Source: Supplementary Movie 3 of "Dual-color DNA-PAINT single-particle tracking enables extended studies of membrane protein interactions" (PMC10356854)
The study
The authors label proteins with DNA docking strands, to which short dye-carrying DNA imager strands from solution bind transiently and exchange. They use two orthogonal strand pairs to track single membrane proteins in two colours at once, on artificial bilayers and on live cells.

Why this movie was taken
It is a close-up from the cell-free assay. Purified His- and SNAP-tagged FKBP(f36v) is anchored to a fluid supported lipid bilayer on glass; there are no cells. Anti-SNAPtag antibody is present as a dimerization agent. Each spot is labelled protein in one of two colours; in the paper's figure magenta is Cy3B and green is ATTO643, presumably the same here. Circles are added by the authors: white marks individually followed molecules, and blue circle and track are the overlay for a pair scored as co-diffusing. Single panel, TIRF microscopy, 40 ms per frame, replayed at 25 frames per second (real time); the printed clock runs from 0.00 to 25.68 s. Scale bar 4 µm.

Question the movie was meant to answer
How do the marked molecules move relative to each other over time, and do they interact?

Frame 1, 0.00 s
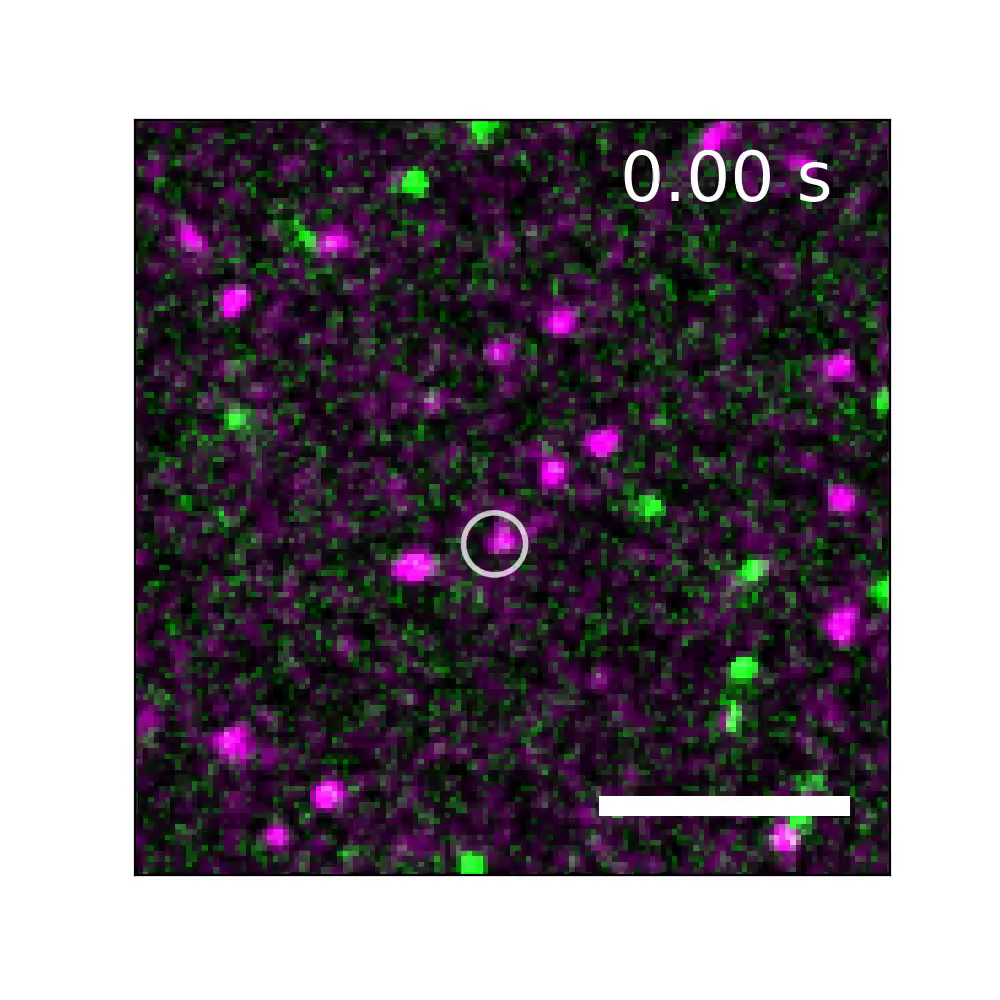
Single FKBP(f36v) proteins are anchored by their His tags, probably through nickel-chelating lipids, to a fluid bilayer, so each should wander in two dimensions as its lipid anchors diffuse. There is no cytoskeleton or cellular machinery to confine or drive them. Each visible protein carries a DNA docking strand holding an imager with either Cy3B or ATTO643. Imagers unbind and are replaced from solution, which in principle lets one protein be followed longer than a single dye would last; a spot can therefore vanish without its protein leaving.

The anti-SNAPtag antibody has two binding arms and can bridge two SNAP-tagged proteins. If it joins proteins of different labels, they should travel together over many frames, whereas chance neighbours should soon drift apart.

At the start, the membrane is sparsely labelled, with more distinct Cy3B than ATTO643 spots, mostly separated by a micrometre or more. The followed molecule is a fairly dim Cy3B-labelled protein with no distinct ATTO643 partner inside its circle, so it shows no sign of a two-colour complex, though an unlabelled or same-colour partner would be missed. Elsewhere a few Cy3B and ATTO643 spots touch, but one frame cannot distinguish binding from a passing encounter.

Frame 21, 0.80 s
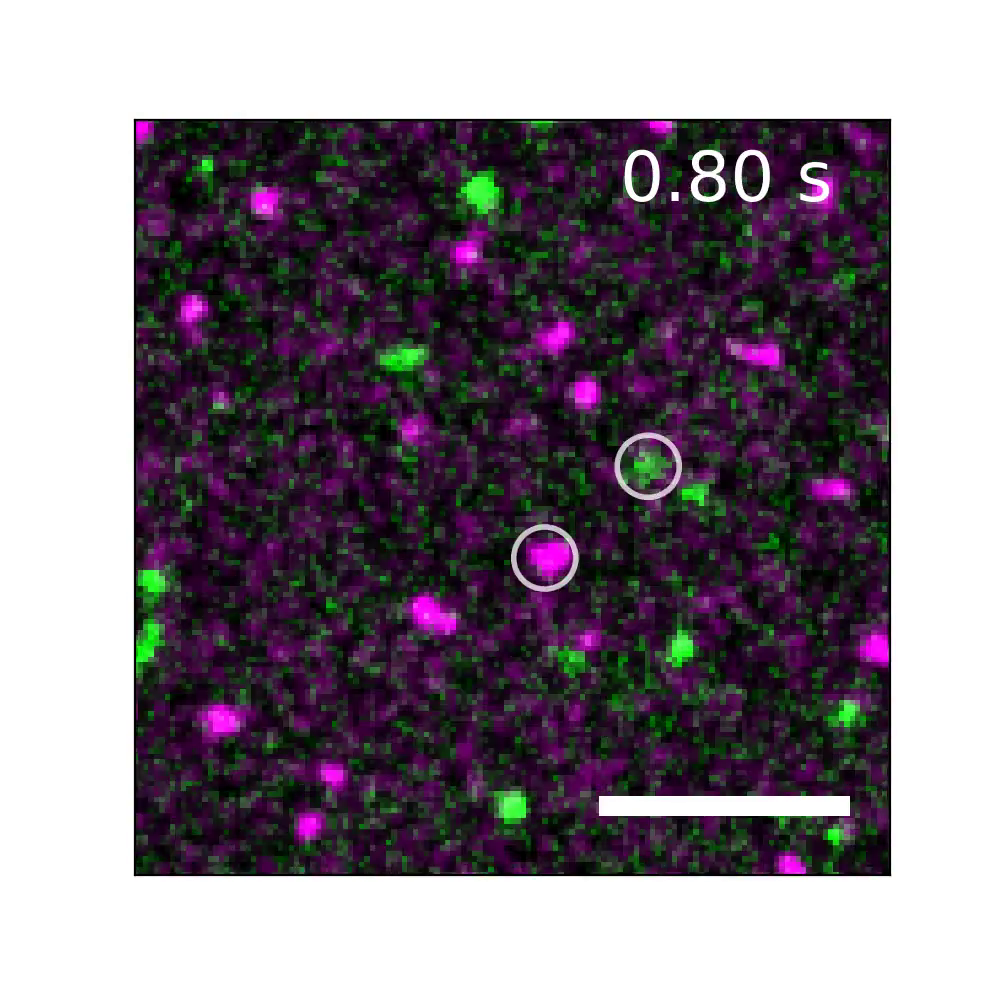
The two followed proteins diffuse independently in the bilayer, with no sign of a shared complex. An ATTO643-labelled protein is now tracked beside the Cy3B-labelled one, and it is probably the unmarked ATTO643 neighbour already present at the start. Their separation wanders between about 2 and 3 µm and ends near 2.2 µm. That is too far for one antibody, which spans only tens of nanometres, to bridge.

The ATTO643 protein shifts by close to a micrometre within 0.16 s and reverses direction, as expected for Brownian motion. The Cy3B protein stays within a few tenths of a micrometre until about 0.64 s, then moves roughly half a micrometre. It could be slowed by a heavier complex or extra lipid attachments, but a track this short may differ by chance. Its brightening at 0.80 s might be a second Cy3B molecule passing close by.

Elsewhere, unmarked Cy3B and ATTO643 spots overlap at moments, but without a continuous shared path these may be chance encounters.

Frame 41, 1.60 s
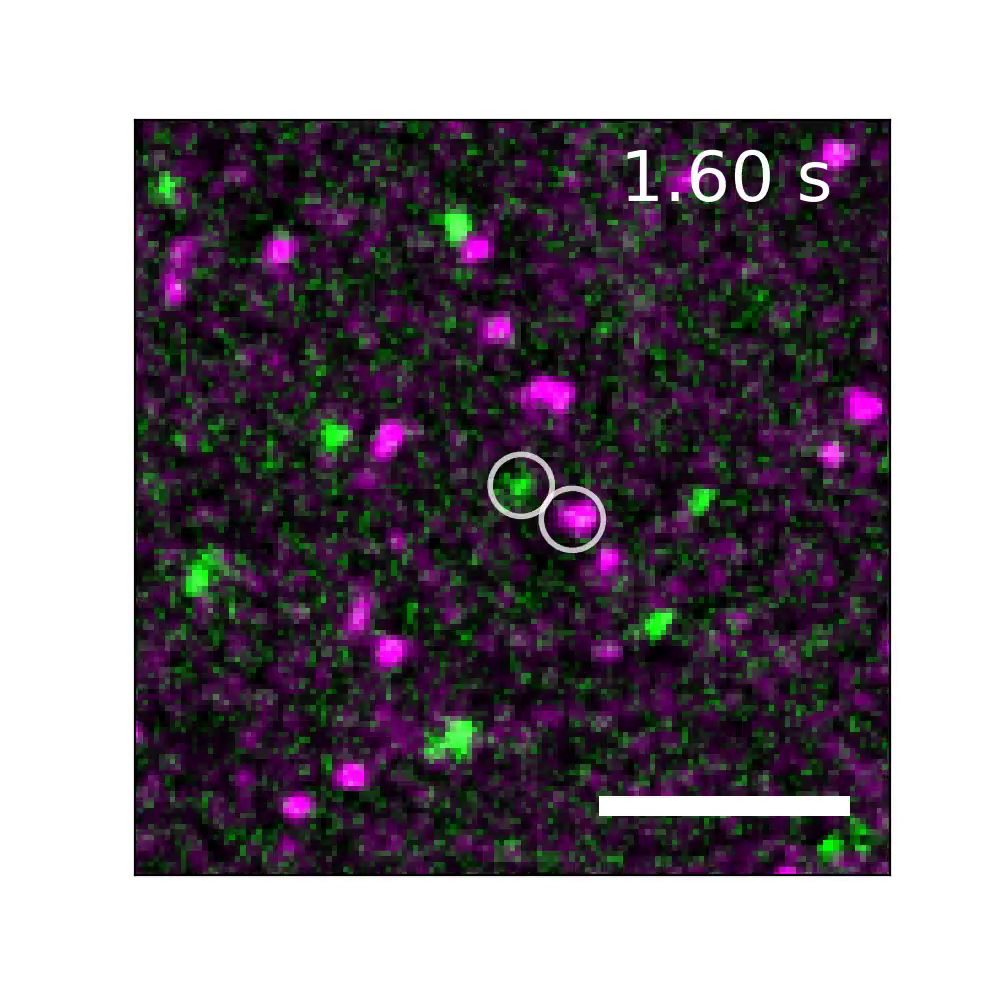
The two followed proteins draw closer by diffusion but have not bound. Their separation falls from about 2.4 µm at 0.96 s to 1.3 µm at 1.28 s, reopens to 2.5 µm at 1.44 s, then drops to roughly 1 µm. That reversal fits independent random walks rather than attraction, and the remaining gap is still far beyond an antibody's reach.

The ATTO643 protein does most of the travelling, including almost 2 µm in the last 0.16 s, while the Cy3B protein again moves by half a micrometre or less between sampled times. This strengthens the impression of unequal mobility, perhaps from extra lipid anchors or an unseen partner.

An unmarked Cy3B spot meets the ATTO643 protein around 1.12–1.20 s and again near 1.44 s, but they separate after each contact, so stable bridging is unlikely. Another Cy3B spot separates from the followed one by 1.12 s, supporting the idea that a close neighbour, rather than a bound partner, caused the earlier brightening.

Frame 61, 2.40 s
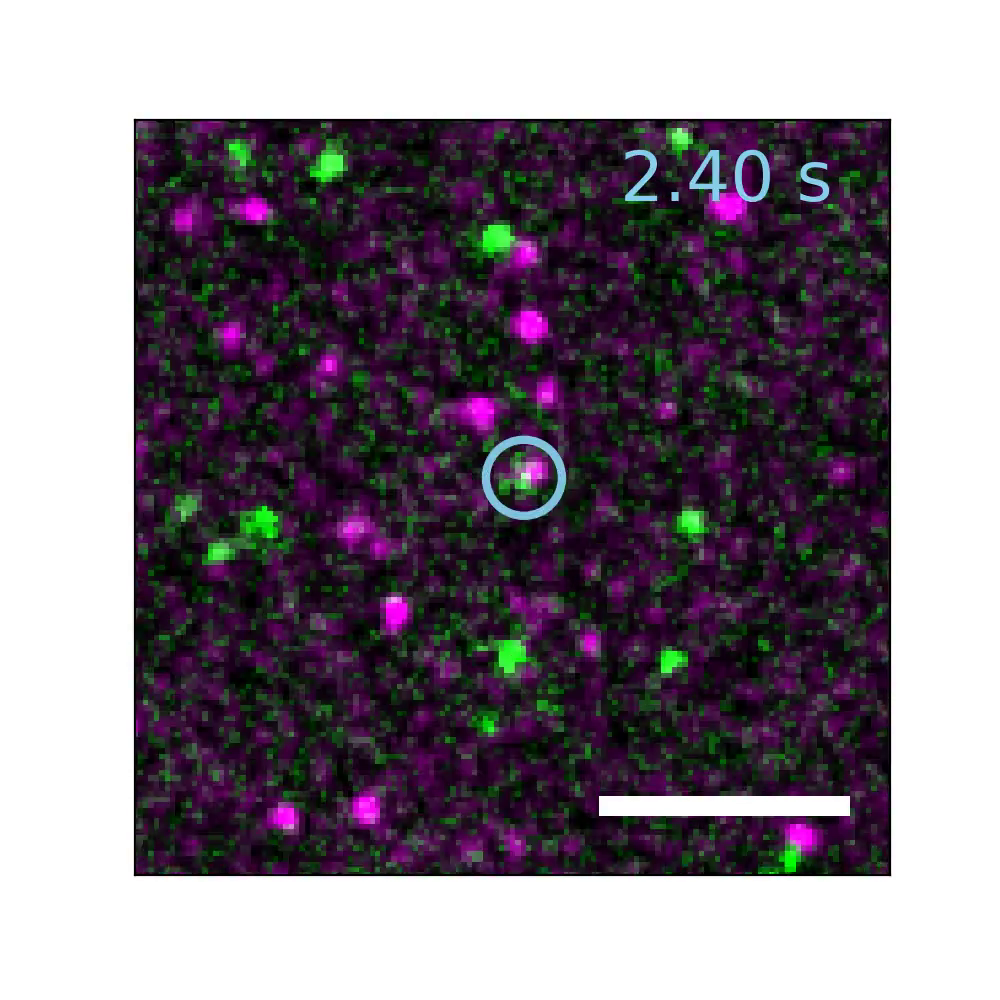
The followed proteins make a near miss, diffuse apart, then come together, perhaps as an antibody-bridged dimer. Their separation falls to about 0.5 µm at 1.76–1.84 s and reopens to about 1.3 µm by 2.08 s. Proteins confined to a plane readily re-encounter each other, so the failed approach needs no attraction.

By 2.40 s the Cy3B and ATTO643 signals overlap within a few tenths of a micrometre, and the authors' circle marks the start of scored co-diffusion. An antibody already holding one SNAP tag could have captured the other with its free arm. Overlap at diffraction-limited resolution cannot prove contact; shared movement must do that. The ATTO643 protein is faint and unmarked at 2.16–2.24 s, but a dim ATTO643 spot persists about 0.8–0.9 µm from the Cy3B protein and is marked again 0.6 µm away at 2.32 s, so the partner is probably the protein followed before.

Nearby, an unmarked Cy3B–ATTO643 pair overlaps around 2.00–2.16 s but lies about 0.5 µm apart by 2.32–2.40 s, showing that overlap lasting several frames need not mean stable binding.

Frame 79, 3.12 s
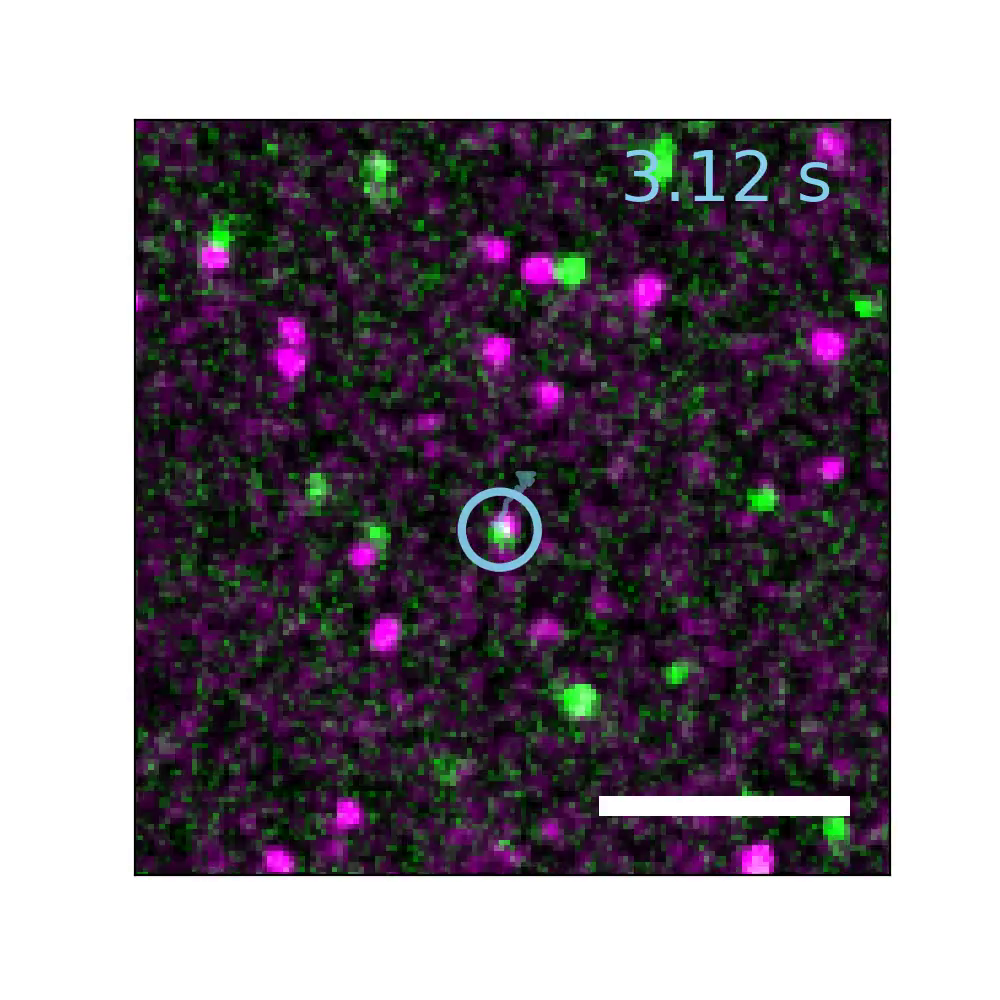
The Cy3B- and ATTO643-labelled proteins now behave as one diffusing complex, most likely two SNAP tags held by one antibody. Their signals overlap at every sampled time through 3.12 s while moving together. They make little progress until about 2.64 s, then wander to roughly 0.9 µm from where co-diffusion was first scored. Unbound proteins moving as independently as these did earlier would probably have separated by a micrometre or more over 0.72 s, so shared displacement is much stronger evidence than overlap alone.

The ATTO643 partner no longer makes jumps approaching 2 µm; the pair shifts by less than about 0.5 µm between sampled times. Joining two sets of lipid anchors should add drag, although this Cy3B protein was already slow and the track is short.

Nearby, an unmarked Cy3B–ATTO643 pair merges at 2.64 s, separates to about 0.5 µm by 2.72 s, and closes again at 2.88 s. The Cy3B protein then drops away, and a different Cy3B protein seems to be the one beside the ATTO643 protein at 3.04–3.12 s, about 0.4–0.5 µm off. That gap exceeds an antibody's reach, so successive encounters fit better than continuous bridging.

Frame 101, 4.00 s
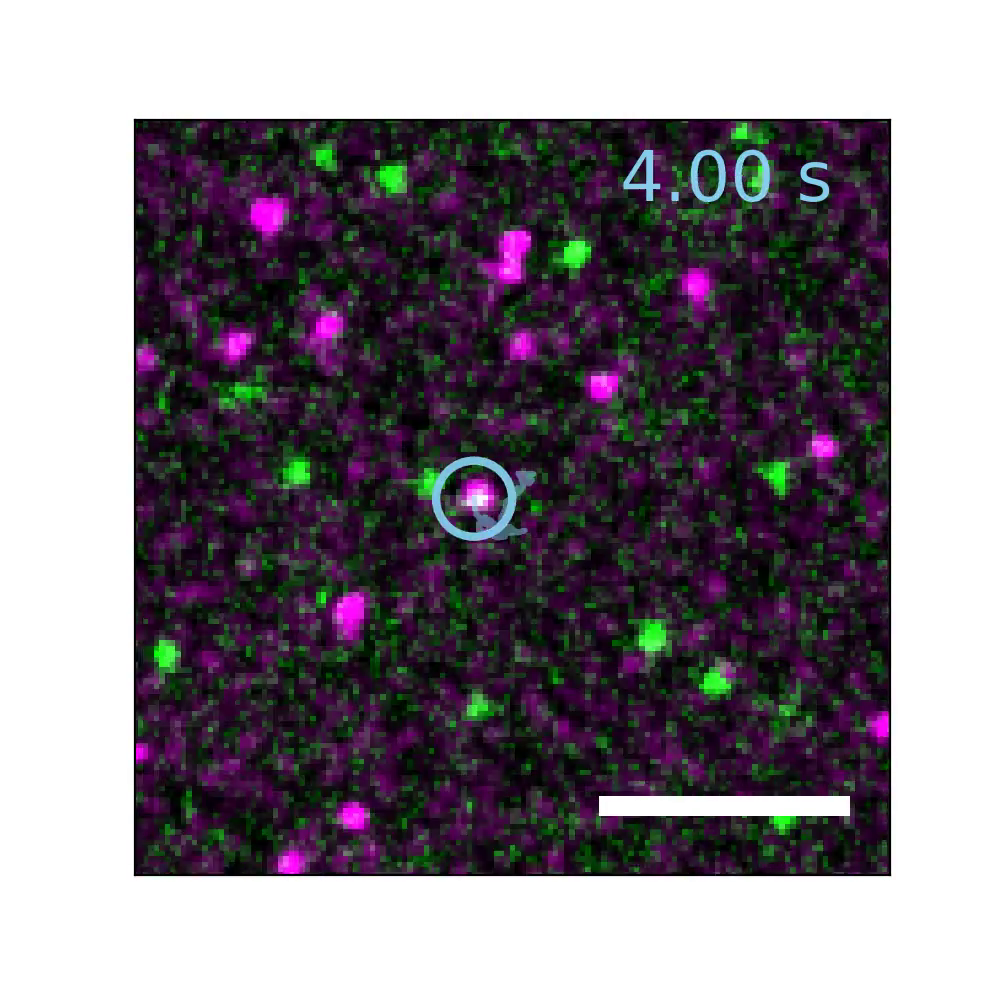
The antibody-bridged dimer, if that is what it is, holds together as it diffuses. Its Cy3B and ATTO643 signals stay within a few tenths of a micrometre at every sampled time, extending shared movement to about 1.6 s. The pair also reverses as a unit: it drifts about 0.4 µm one way by 3.36 s, returns about 0.5 µm by 3.52 s, and makes another half-micrometre step just before 4.00 s. Two unlinked proteins would be unlikely to match such undirected steps, so continuous bridging is now better supported. The relative brightness of the two dyes varies, but neither signal is lost.

Two unmarked Cy3B–ATTO643 pairs provide a contrast. One starts about 0.4 µm apart and exceeds 1 µm by 3.36 s; the other stays about 0.4–0.6 µm apart until 3.44 s, then opens to about 0.7–1.1 µm. Neither closes to a stable overlap, so both look like passing encounters.

Another ATTO643-labelled protein comes within about 0.8 µm of the dimer at 4.00 s, still too far to be bound.

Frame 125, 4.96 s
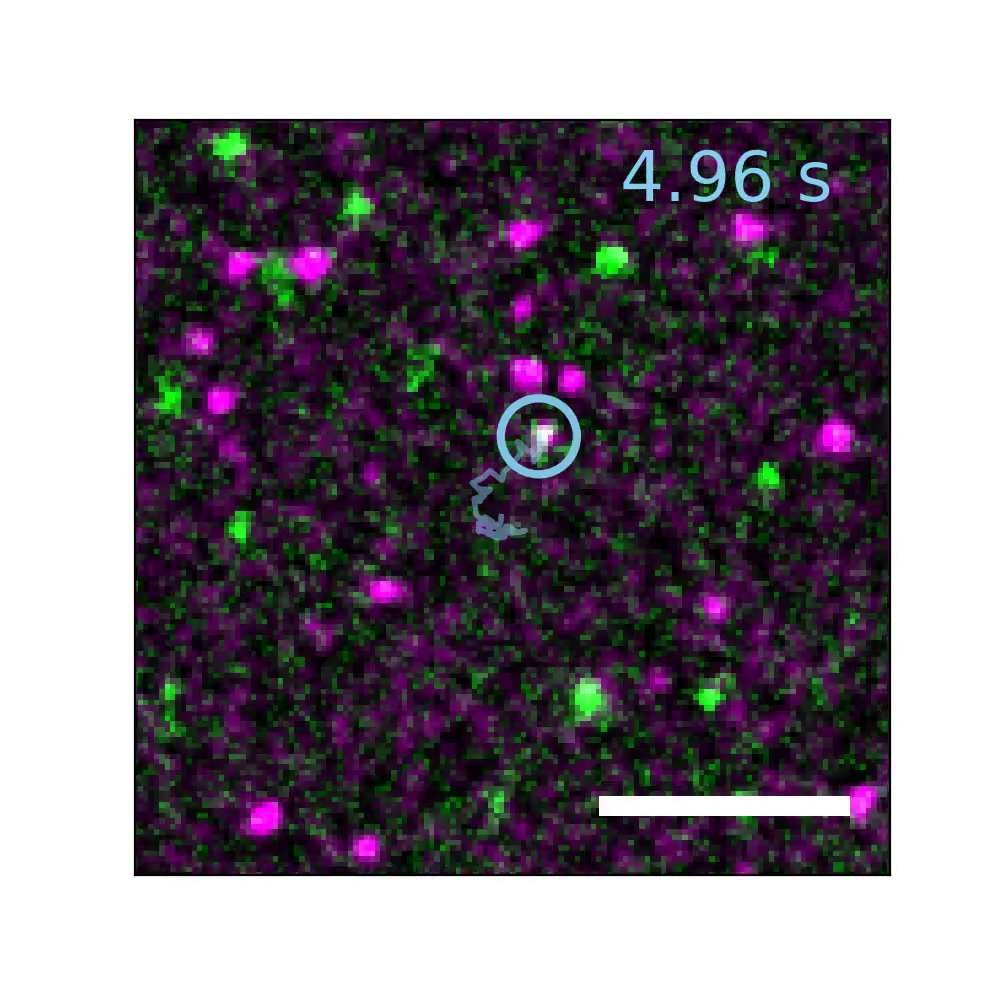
The probable antibody-bridged dimer stays intact, its two proteins sharing a path for about 2.6 s since co-diffusion was first scored. Its Cy3B and ATTO643 signals remain overlapped at every sampled time as it moves 1.4 µm overall, including about 0.7 µm between 4.48 and 4.64 s. Neither protein is left behind in that larger step, further supporting physical linkage. The path looks directed, but neighbouring proteins do not drift the same way, so diffusion explains it better than bilayer flow.

The nearby ATTO643 protein does not join the complex. If one molecule is being followed, it comes within about 0.5 µm of the dimer at 4.08 s, then shuttles between about 0.8 and more than 2 µm away, moving over 1 µm in 0.16 s while the dimer moves about 0.4 µm. That close approach without capture shows how easily unlinked proteins pass, and the contrast in speed is consistent with extra anchor drag.

Two Cy3B proteins come within about 1 µm of the dimer without merging. Two unmarked Cy3B–ATTO643 pairs overlap near 4.32 and 4.80 s, but each is roughly 0.8 µm apart 0.16 s later, fitting chance passages.

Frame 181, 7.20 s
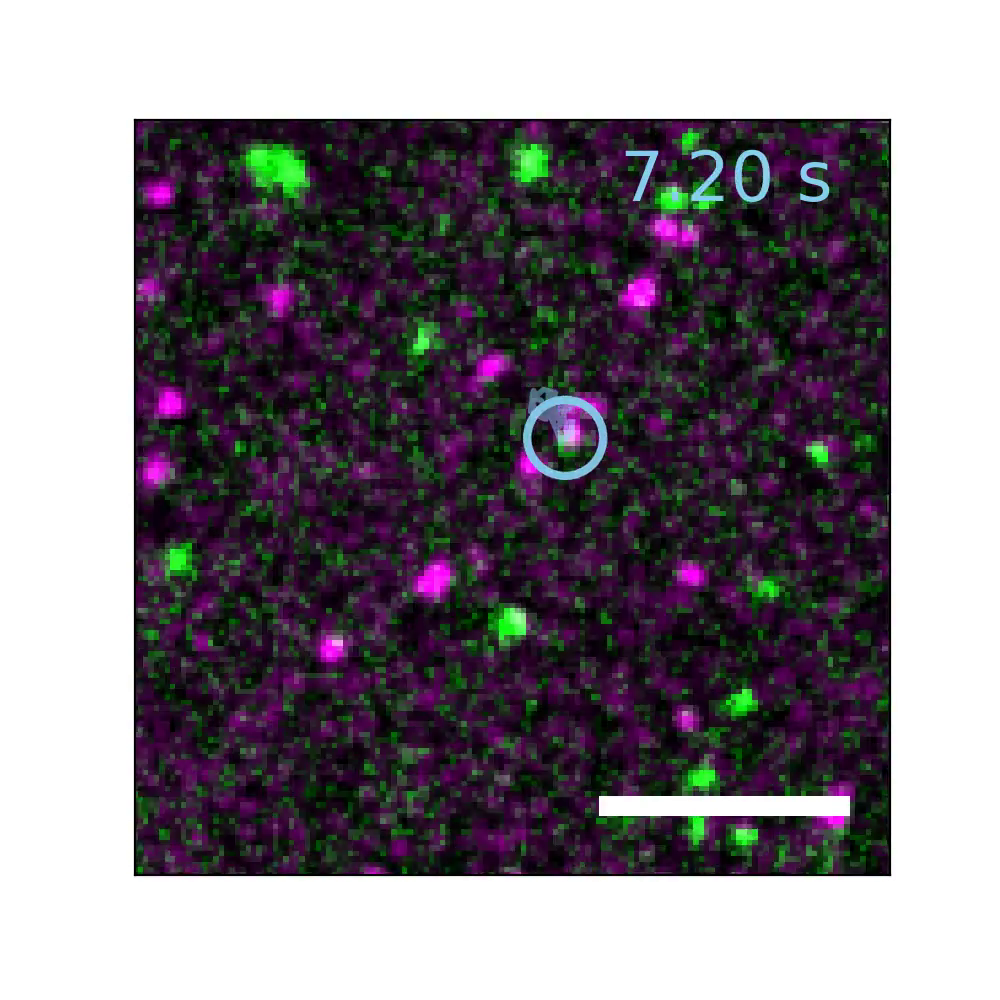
The probable antibody-bridged dimer persists, with its Cy3B and ATTO643 signals overlapping throughout, about 4.8 s after co-diffusion was first scored. It moves about 0.6 µm further by 5.28 s, then doubles back and lingers within roughly half a micrometre until 6.88 s before stepping about 0.5 µm away. This loss of direction supports diffusion over flow for the earlier run. Unbound proteins could linger near each other by chance, so the long tangle adds less proof of linkage than the earlier matched steps.

A second Cy3B protein meets the dimer soon after 5 s. The Cy3B signal is drawn out at 5.12 s and broad and brighter from 5.20 to 5.52 s. Two Cy3B spots then part, one lying about 0.4 µm off at 5.60–5.68 s and 1 µm off by 5.84 s, while ATTO643 keeps a Cy3B partner. A passing encounter is simplest, but the two Cy3B proteins were unresolved for about 0.4 s, so which one stayed is not certain. The remaining Cy3B signal is weak at 5.76 s and normal again at 5.84 s, as brief imager loss would produce.

At least one Cy3B protein then stays within roughly 0.4–1.2 µm, and two flank the dimer by 6.88 s.

